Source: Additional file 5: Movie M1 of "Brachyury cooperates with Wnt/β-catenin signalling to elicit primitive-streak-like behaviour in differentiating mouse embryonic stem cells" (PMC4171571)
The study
The authors culture mouse embryonic stem cells in conditions intended to model early events of gastrulation. They use live imaging, cell tracking, flow cytometry, immunostaining and inhibitors to study how signalling, expression of the transcription factor brachyury (Bra) and cell behaviour relate.

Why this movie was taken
It follows living Bra::GFP cells, which carry GFP inserted into one copy of the Bra locus, so green fluorescence reports Bra expression. Adherent cells on gelatin are in N2B27 medium with activin A plus CHIR99021 (a GSK3 inhibitor that mimics Wnt/β-catenin signalling). It is a single panel: widefield phase contrast (grey) overlaid with GFP (green), 20× objective. The whole field has a green tint from the first frame; the paper does not comment on it. Images were taken every 10 min; the printed clock (h:min) runs from 00:00 to 95:20. Some file frames may be duplicates. No scale bar is visible.

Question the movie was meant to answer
Over about four days in this medium, how do the cells' shape, grouping and movement change, if at all, and when and where does the reporter signal change?

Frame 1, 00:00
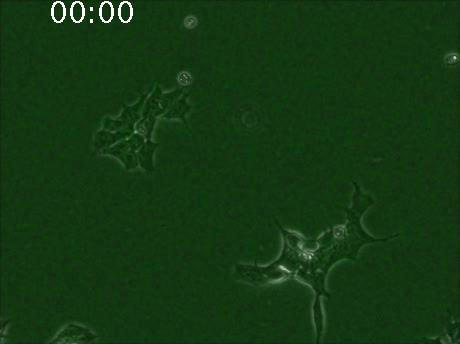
These mouse embryonic stem cells are being pushed toward a primitive-streak-like fate. Activin signals through Smad2/3, while CHIR99021 blocks GSK3 so that β-catenin builds up; in the embryo, Nodal and Wnt signals of this kind switch on brachyury in epiblast cells at the streak. From other work, Bra-expressing cells there loosen E-cadherin junctions, undergo an epithelial-to-mesenchymal transition and migrate. The GFP in one Bra locus reports when each cell turns the gene on, though GFP must mature and is long-lived, so it lags behind both onset and shut-off. The experiment asks whether reporter activation and changes in cohesion and movement go together.

At the start the cells are still grouped and show no detectable Bra::GFP: the signal over them matches the cell-free gelatin, so it is background. One colony is a flat sheet of roughly ten cells with tight shared borders. The other is stretched, with long processes anchored to the substrate and smooth, inward-curving edges between them, probably actomyosin tension spanning adhesion sites. So spiky, spread outlines already exist before reporter expression and do not by themselves indicate EMT. A few isolated round cells are probably poorly attached or dying. One frame cannot show whether any cells are migrating.

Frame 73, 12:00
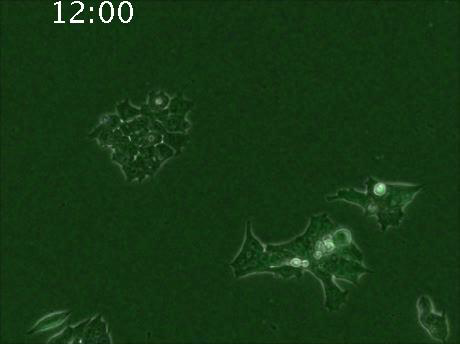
The stretched colony is splitting, and some of its cells are probably starting to report Bra. It first flattened into a broader sheet, then drew out an arm of cells over 8-10 h. By 12:00 the thin bridge had parted, leaving two groups, each still joined internally. Protrusions pulling in opposing directions probably exceeded what the few junctions in the bridge could hold. This is fission of a cohesive group, not yet the cell-by-cell scattering expected of a full EMT.

From about 8 h, flat cells in this colony become slightly brighter than the gelatin, consistent with weak, uneven Bra::GFP. The brightest are rounded cells, a less reliable readout because thickness, phase halo or autofluorescence from dying cells could add signal.

The compact colony pulled in its edges around 6 h, then respread in place. It now has more visible cells, probably through division, and keeps tight borders with little or no reporter. Colonies in the same medium therefore respond unevenly.

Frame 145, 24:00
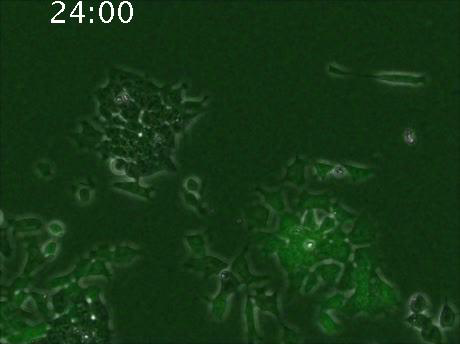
Cells in the responding colony are now clearly reporting Bra, and some are leaving it as individuals. The 12:00 fission lasted only about an hour: the smaller group swung back, touched its neighbour again by 13:00, stayed beside it and had merged with it by about 18:30, so that split was reversible remodelling. Flat cells then brightened well above the gelatin, which supports real Bra::GFP rather than the halo of rounded cells. The onset fits β-catenin and Smad2/3 acting together on Bra, plus GFP's maturation lag.

From about 17:00 single cells separate from the colony, and by 20:00 its margin has loosened into spiky cells with gaps between them, as expected if junctions weaken and motility rises in an early EMT. At 22:50 the field jumps, focus softens and about three-quarters of the bright rounded cells vanish within one 10-min interval, probably a medium change rinsing off loosely held cells. The attached interior keeps the strongest reporter, while many dispersed cells are dim, so reporter level alone does not predict who leaves. Cell stacking may exaggerate that contrast.

The lower-left group also sheds cells and shows patchy reporter. The compact colony has grown denser, probably by division, and stays cohesive and almost reporter-negative, with only a few elongated cells at its edge.

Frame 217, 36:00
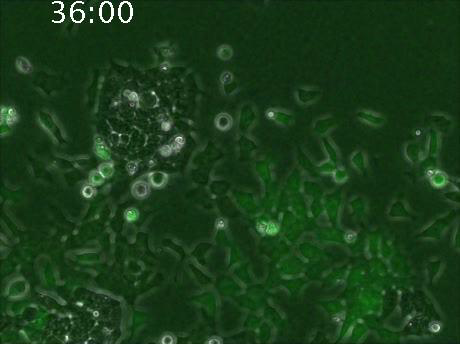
The responding colony has now come apart almost completely, moving from partial loosening to mesenchymal-like dispersal. Its bright core held together until about 30:00, then opened into spindle-shaped and angular cells that spread across the gelatin between the colonies. The core's brightness at 24:00 therefore marked delayed dispersal rather than exemption from it. Most dispersed cells carry modest, uneven Bra::GFP. They look dimmer than the former core, perhaps because they are flatter, so this need not mean *Bra* is being switched off. Division and cells entering from outside the field probably add to the crowd.

The compact colony remains tightly bordered and nearly reporter-negative, even with loose cells now against its edge. A second, similar island condensed from a few cells at lower right at about 26:00-30:00. Those cells were still loose and shape-changing at 22:00-24:00, yet showed no reporter beside neighbours that were already bright. Here low *Bra* preceded tight packing, so compaction alone did not silence the reporter. Retained E-cadherin and a more pluripotent state could link strong cohesion and low *Bra*, though this movie reports neither. Rounded, bright cells could be dividing or dying.

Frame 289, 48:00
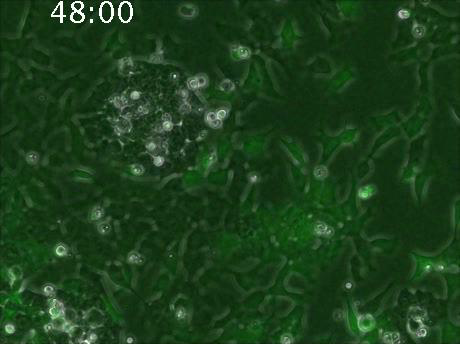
Mesenchymal-like cells now occupy most of the gelatin, having spread past the compact colony into the area above and to its left. Cells at the open edges keep spindle or angular shapes, often touching end to end in changing chains; in the crowded centre soft focus hides thin borders, so how tightly the cells pack is uncertain. Migration probably combines with division and entry from outside the field. Many still carry modest Bra::GFP, including well-separated flat cells, so the signal is not just crowding. The bright cluster beside the lower-right island lasted until about 42:00, then dispersed or dimmed; GFP's persistence means *Bra* transcription could already be falling.

The compact colony stays cohesive and nearly reporter-negative, even with Bra::GFP cells against its edge, so contact with them has not visibly converted it. From about 40:00 rounded cells accumulate on it and its outline blurs, while its footprint barely grows. Division, piling up and extrusion of dying cells could all contribute. The lower-left colony differs: brighter reporter cells appear along its margin by 46:00, perhaps local activation or arriving cells.

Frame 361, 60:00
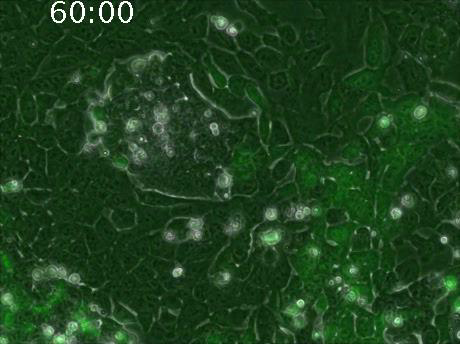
The dispersed cells have filled most of the remaining gelatin and now form a nearly continuous layer. At 49:20 the field jumps, focus sharpens on the attached cells and more than half of the bright rounded material disappears within 10 min, including most of it on the compact colony. This resembles the loss at 22:50 and suggests another medium change. The sharper view shows flat, polygonal cells already abutting below the compact colony. On the opposite side, spindle-shaped cells advance into open gelatin until about 58:00, then meet neighbours and broaden. Gaps open beside the compact colony at 54:00-56:00 and close again, so the layer is still moving. Crowding may be enough to explain the shape change; renewed contact does not prove a return to epithelium.

Bra::GFP has become regional. It falls to background through much of the central layer but persists in the newly filled area and the lower-left group. *Bra* may be declining centrally, with dilution by division and GFP turnover, or positive cells may have moved outward.

The compact colony remains mostly reporter-negative and regains a smooth, sharp edge by 58:00-60:00, suggesting cohesion or boundary tension. The few positive cells sit at its rim.

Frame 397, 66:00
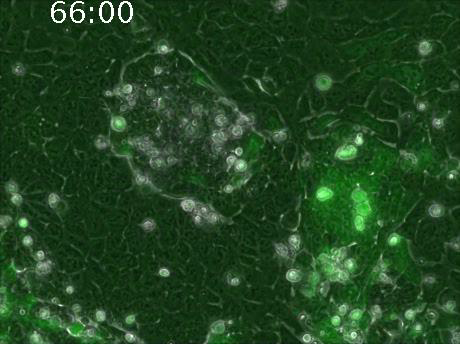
Bra::GFP cells to the right of the compact colony have concentrated into a smaller, brighter patch, and at least one divides there. At 60:00 their modest signal reached well into the recently filled area above; by 63:00-66:00 much of that area is dim, while the patch's flat cells brighten and their borders become harder to see. Convergence and piling up could produce this, as could *Bra* being maintained or raised locally while GFP decays around it. Density alone is a poor explanation, because the equally confluent central layer stays near background.

From about 64:00, very bright rounded cells appear on the patch. One is round by 64:00, splits at 64:40 and leaves two smaller, equal round cells side by side at 65:00, the sequence expected of mitotic rounding and cytokinesis, so some reporter-positive cells still divide. A bright round neighbour that appears at 64:10 has not divided by 66:00, so rounding has other causes too; extrusion or death is possible. Rounding also exaggerates brightness.

The compact colony keeps its sharp boundary and mostly negative interior, with reporter cells still at its rim. The lower-left group briefly shows a similar smooth edge at 61:00-63:00, which then shifts and breaks up, so separation there is less stable.

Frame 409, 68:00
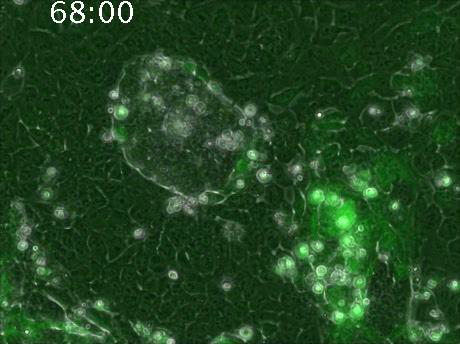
Bra::GFP cells in the patch beside the compact colony are increasingly rounding up and piling into a narrower, crowded column. Many rounded cells now sit over or among flatter positive neighbours, and in the upper part a few merge into one very bright, poorly focused mass. Stacking and focus probably account for much of that brightness, so it need not mean more *Bra* transcription. A bright round cell present since 64:10 still appears round in nearly the same place at 68:00, without dividing or respreading, whereas the cell that divided at 64:40 had been round for only about 40 min. Mitosis therefore explains only part of the rounding; loss of substrate adhesion, extrusion by crowding or early death seem likely for the longer-lasting round cells. Flat positive cells flanking the patch show that expression is not confined to rounded cells.

The compact colony draws in slightly and gains a smoother, more oval rim, consistent with cohesion and contractile edge tension. Its interior stays almost reporter-negative, while Bra::GFP cells remain at its rim. The confluent central layer stays near background.

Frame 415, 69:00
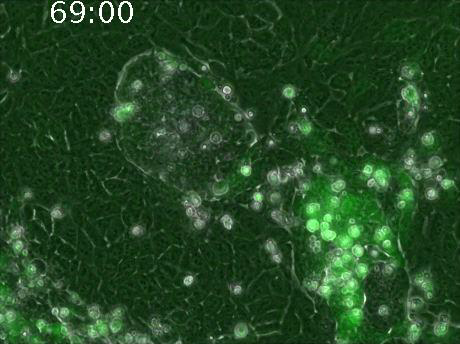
Rounding is spreading among the Bra::GFP cells beside the compact colony, while broad, flat positive cells remain beneath or between them. The bright mass from 68:00 resolves into separate round cells within 10-30 min, supporting stacking and focus as much of its brightness. More round cells then appear on the patch's far flank, where flat positive cells lay at 68:30-68:40; some probably detached, though others may have drifted in. The lower-left group also becomes studded with round cells, many positive. Crowding, weakened adhesion or stress probably contributes. Density alone is again insufficient, because the confluent central layer stays mostly flat and near background; dim round cells show that high reporter is not required either.

The compact colony remains cohesive and largely negative, with positive cells at its rim. The larger clumps of rounded cells on its surface thin out by 68:50, probably through shifting or shedding, so the surface material was loosely held rather than part of the colony's cohesive body.

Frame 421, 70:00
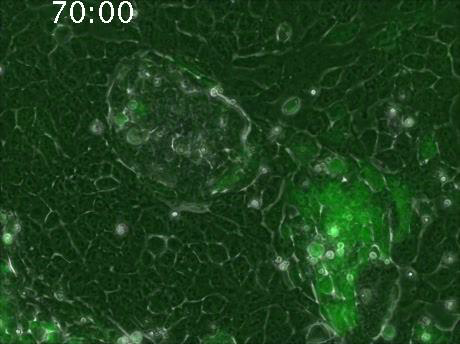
Most of the rounded cells leave at once between 69:50 and 70:00, exposing a continuous adherent layer beneath. Until then they jostled over the Bra::GFP patch, the bright cluster staying round for about 50 min. About 70% of the bright rounded material goes across the whole field while the field itself jumps, as at 22:50 and 49:20. Such abrupt loss, recurring roughly daily, is too fast and synchronous for respreading or division; medium changes probably rinsed off loosely held cells, though the movie does not show one. Focus rises onto the rounded cells at 69:50 and returns to the layer at 70:00, but this cannot by itself account for so few remaining. Most were therefore weakly attached, probably extruded or dying, even though at least one earlier round cell had divided.

The patch keeps broad, moderate Bra::GFP in its flat cells, so most of the reporter belongs to attached cells; the lost cells took perhaps a third of the patch's summed signal, including its brightest peaks. Central cells, still near background, show clear polygonal borders, consistent with close packing but not proof of restored epithelial junctions. The compact colony and the reporter-negative island beside the patch stay in place, confirming firmer cohesion and adhesion than the shed cells had.

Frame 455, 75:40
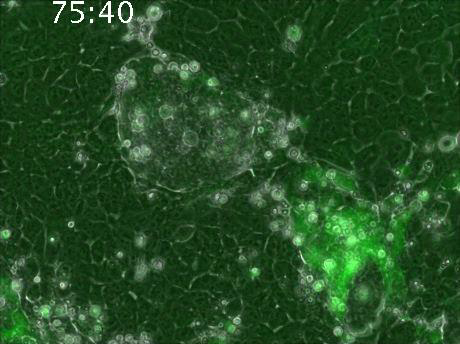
The attached cells are shedding rounded cells again, so the loss at 70:00 cleared an accumulation without ending its source. Few remain at 71:00-72:50, but from about 73:50 they build up over the Bra::GFP patch, the lower-left group and the compact colony's surface and rim. Many are small and clustered, suggesting extrusion or death, though some may be floating cells that resettled. The flat, near-background central layer carries far fewer, so shedding is concentrated in piled-up areas and along colony boundaries. Both positive and dim cells round up, so *Bra* is not required.

The attached Bra::GFP cells also rearrange around the small negative island. At 70:00 they lie mainly along one side; from 72:50 they extend over its top, and by 74:40-75:40 they flank both sides. Flat positive cells from the far flank probably shifted in, although local activation is possible. The island keeps a sharp border and a mostly negative interior, as if the two populations adhere poorly to each other. The compact colony also stays cohesive and mostly negative, while its outline broadens.

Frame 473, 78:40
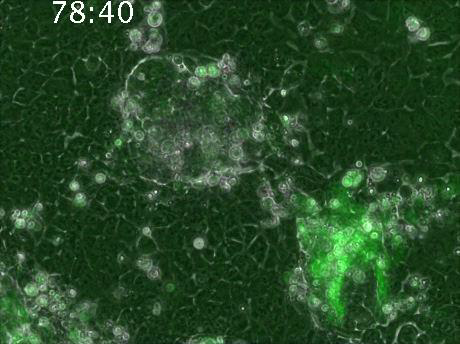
The Bra::GFP cells are drawing more closely around the small negative island while continuing to shed rounded cells. The broad, dim flank on the island's far side gives way from about 76:40 to a narrow strip that is brighter by 78:40, so positive cells form an arch with two arms along the island's edge. Convergence and thickening could produce this, as could loss of outlying cells; brightness alone does not show rising *Bra*. The island remains mostly negative, so neither invasion nor conversion by contact is evident.

At the patch's top, flat positive cells shrink to a compact spot by 77:10 and stay flat there until 78:30. At 78:40 that spot has abruptly become a bright, two-lobed rounded body. No single rounded cell precedes it, so contraction or detachment of existing cells fits better than a division.

The compact colony retracts its corner facing the patch and becomes rounder, consistent with cohesion and edge tension, and stays largely negative. Rounded cells thicken over the lower-left group and spread sparsely onto the central layer, whose polygonal cells remain near background.

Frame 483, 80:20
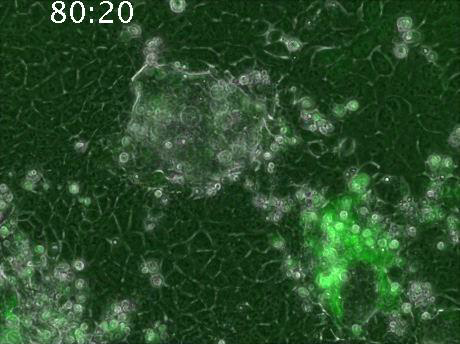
The Bra::GFP cells keep their hold around the small negative island, but the patch is being remodelled rather than closing in steadily. Its flank nearest the central layer draws inward, while the narrow strip along the island's far side broadens by 79:30-80:20, probably as positive cells shift or spread there. The island becomes a clearer oval and stays mostly negative, so the two populations still do not visibly mix. Differential adhesion or tension at their boundary could explain this.

The bright two-lobed body at the patch's top closes into one compact mass by 79:10, then becomes broader and dimmer from 79:50. Two lobes merging is the reverse of a division and suggests rounded cells clumping or one cell contracting; loosening or a focus change could explain the later dimming without lower *Bra*.

The compact colony's rounded upper rim becomes angular, with straight edges meeting at a corner, suggesting tension between anchored points. It remains cohesive and largely negative. Rounded cells extend rapidly over the lower-left group, roughly doubling the area they cover, while the central layer stays polygonal and near background.

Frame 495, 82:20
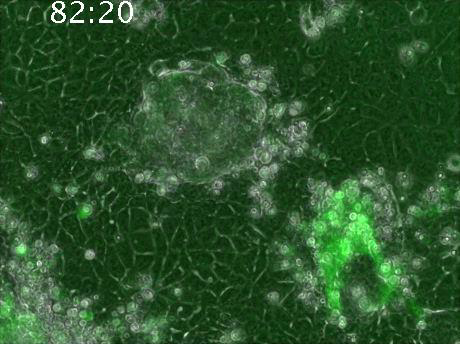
The Bra::GFP cells keep an arch around the small negative island while the patch's top turns over quickly. The compact mass there at 80:20 is gone within 10 min, so it was probably shed or displaced. Positive cells gather over the island's apex, where bright rounded cells merge and separate within 20-40 min, so stacking probably supplies much of the peak signal. Dim rounded cells thicken along the patch's upper far flank, replacing a thin-walled clear profile last seen at 81:20, perhaps a collapsing blister or swollen cell.

Dim rounded cells also appear over the island from about 81:10. It stays mostly negative, so they need not be invading it.

The compact colony loses its angular upper corner and becomes a smoother oval, suggesting that an anchor there released. Rounded cells clear from its surface and cluster along its rim toward the patch, probably as loosely held debris.

One bright positive cell appears on the central layer between 81:20 and 81:30, too abruptly for *Bra* activation; it probably drifted in.

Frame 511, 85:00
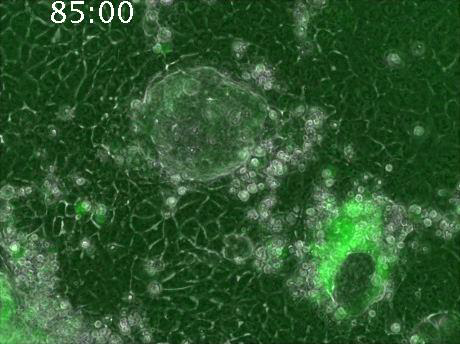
The Bra::GFP cells compact around the small negative island, and the island's edge becomes sharper. Individually bright round cells and a dim gap in the patch's flank give way by 83:40 to a more continuous positive mass, while the patch's top draws toward the island. The positive area shrinks by about a sixth without a gain in total signal, so convergence and stacking can account for the brighter look without more *Bra* transcription. The dim round cells over the island are gone by 83:10, exposing a dark oval and supporting the view that they were loosely held on top, not invading.

Since about 80:30 a faint extra signal has also spread almost equally over the central layer, the outer layer and the compact colony. Such uniformity suggests a change in background or scattered light rather than *Bra* switching on in one group.

The compact colony first stretches toward the patch, its near end tapering by 83:40, then retracts into a nearly circular outline by 84:30-85:00. Cohesion and edge contraction could pull it back once adhesions at that end release. It stays largely negative, while rounded cells remain crowded outside its rim.

The bright cell on the central layer holds its place, so it is probably attached or trapped. Nearby, a round, thin-walled profile appears by 83:40, perhaps a fluid blister or swollen cell.

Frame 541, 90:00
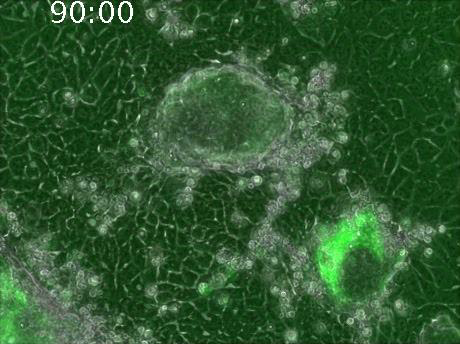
The Bra::GFP cells have pulled into a compact crescent around the small negative island. Their upper column shortens and its pebbly, round-cell texture gives way by 88:20 to a smoother, brighter mass, mainly on the side facing the central layer, while the lower part of the opposite arm thins to almost nothing. The positive area shrinks by about 30% from 85:00 to 90:00 and its summed Bra::GFP falls by about a quarter. Cohesion and piling up can concentrate the signal, but reporter is also being lost, hidden beneath shed cells or declining, so the brighter crescent does not show rising *Bra*. Rounded cells blur the island at 86:40-87:30, but it re-emerges dark and rounder by 88:20, so the populations still do not visibly mix.

The compact colony turns from nearly circular to a flatter, dome-like oval with a thick rim, where shed cells pack into a dense band. The lower-left group also gains a long, smooth edge by 88:20, perhaps a tension-bearing boundary like the colony's.

On the central layer, the thin-walled profile vanishes by 86:40, fitting a collapsed blister. The bright positive cell is lost by 88:20, so it was only temporarily held.

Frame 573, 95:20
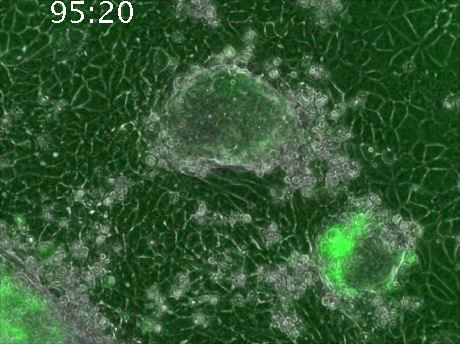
The Bra::GFP cells and the small negative island are rounding into one compact unit. From about 92:40 they share a smooth, nearly circular outer edge, with the brightest mass still facing the central layer. Positive cells also reappear along the island's lower end and far side, so the thinning I noted at 90:00 was temporary rearrangement. Rounded cells partly veil the island, but it stays mostly negative. The patch's summed reporter declines slightly further, while that of the lower-left group grows by roughly a third, through local *Bra* activity or more positive cells in view.

The layer just beneath the compact colony now appears to be under tension. From about 92:40, and clearest at 95:20, long, aligned profiles run beneath the colony's lifted, inward-curving lower edge toward the Bra::GFP cluster. The change is local: most central cells stay polygonal, with no measurable field-wide alignment. Contracting colonies may pull on attached neighbours, though clearing of shed cells there also exposes this pattern.

After four days, strong reporter is mostly in compact clusters, while the layer formed after dispersal shows only a faint, field-wide signal. Early Bra::GFP accompanied scattering, but persistent reporter does not require cells to remain dispersed.

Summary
Activin (Smad2/3) and CHIR99021 (β-catenin) push these cells toward a primitive-streak-like state, and colonies in one dish respond differently. At 00:00 they are cohesive, without detectable Bra::GFP. One colony stretches, splits by 12:00 and rejoins within about an hour, reports Bra weakly from about 8-12 h and clearly by 24:00, and sheds individual cells from about 17:00. Its bright core opens after 30:00, and spindle-shaped cells cover most of the gelatin by 48:00. By 60:00 they form a nearly continuous layer, polygonal in places, whose central part falls to background, through lower *Bra* with GFP dilution and turnover, or because positive cells left. From 63:00 strong reporter concentrates in a patch, where at least one cell divides (64:40). From about 77:00 the patch's positive area halves and its summed signal falls by a third or more as it rounds up with a small negative island; the lower-left group brightens instead. The compact colony stays cohesive and largely negative, its faint late signal no higher than the layer's. Loosely held rounded cells vanish abruptly at 22:50, 49:20 and 70:00, probably at medium changes, then reaccumulate.

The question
Partly answered. Cells go from cohesive colonies (00:00) to individual, spindle-shaped cells (24:00-48:00), then to a confluent layer plus compact clusters (60:00-95:20). Movement changes from colony remodelling to dispersal, then to crowded rearrangement and contraction. Bra::GFP first appears in the colony that scatters, is modest and widespread at 48:00, and becomes regional from 60:00, with the brightest signal in clusters at 69:00-95:20. Onset precedes or overlaps loosening, but bright core cells leave late and positive cells later cluster, so reporter level does not predict dispersal. GFP lag, stacking, one field and no single-cell tracks prevent establishing cause, speed or when *Bra* transcription stops.

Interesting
1. Bra::GFP cells wrap the negative island without visibly mixing (80:20, 95:20). Differential adhesion or boundary tension could sort them, or they could arise from separate founders: a group at this place was already negative while loose at 22:00-24:00. In gastruloids, E-cadherin-expressing islands are surrounded by brachyury cells and later become endoderm [PMC9033300]; in the paper's β-catenin-reporter movie, positive cells also line compact negative colonies. The arrangement is clear; its mechanism is uncertain. Mix differently labelled cells, stain E-cadherin, N-cadherin, Nanog and Sox17, and cut the boundary by laser.

2. The layer formed after dispersal becomes polygonal and reporter-poor (60:00-95:20). It may have passed through a Bra-positive state and then re-epithelialised, perhaps as endoderm, or may simply be crowded. I am confident of the shape, not the fate. Trace the Bra lineage and stain Sox17, Foxa2, mesoderm markers and ZO-1.

3. A band of cells beneath the compact colony aligns as its lower edge lifts (92:40-95:20), suggesting that contracting colonies pull on the layer. This is tentative: the alignment is local, and clearing debris also exposes it. Use traction-force microscopy, laser cuts and a brief ROCK or myosin inhibitor, checking whether alignment relaxes.

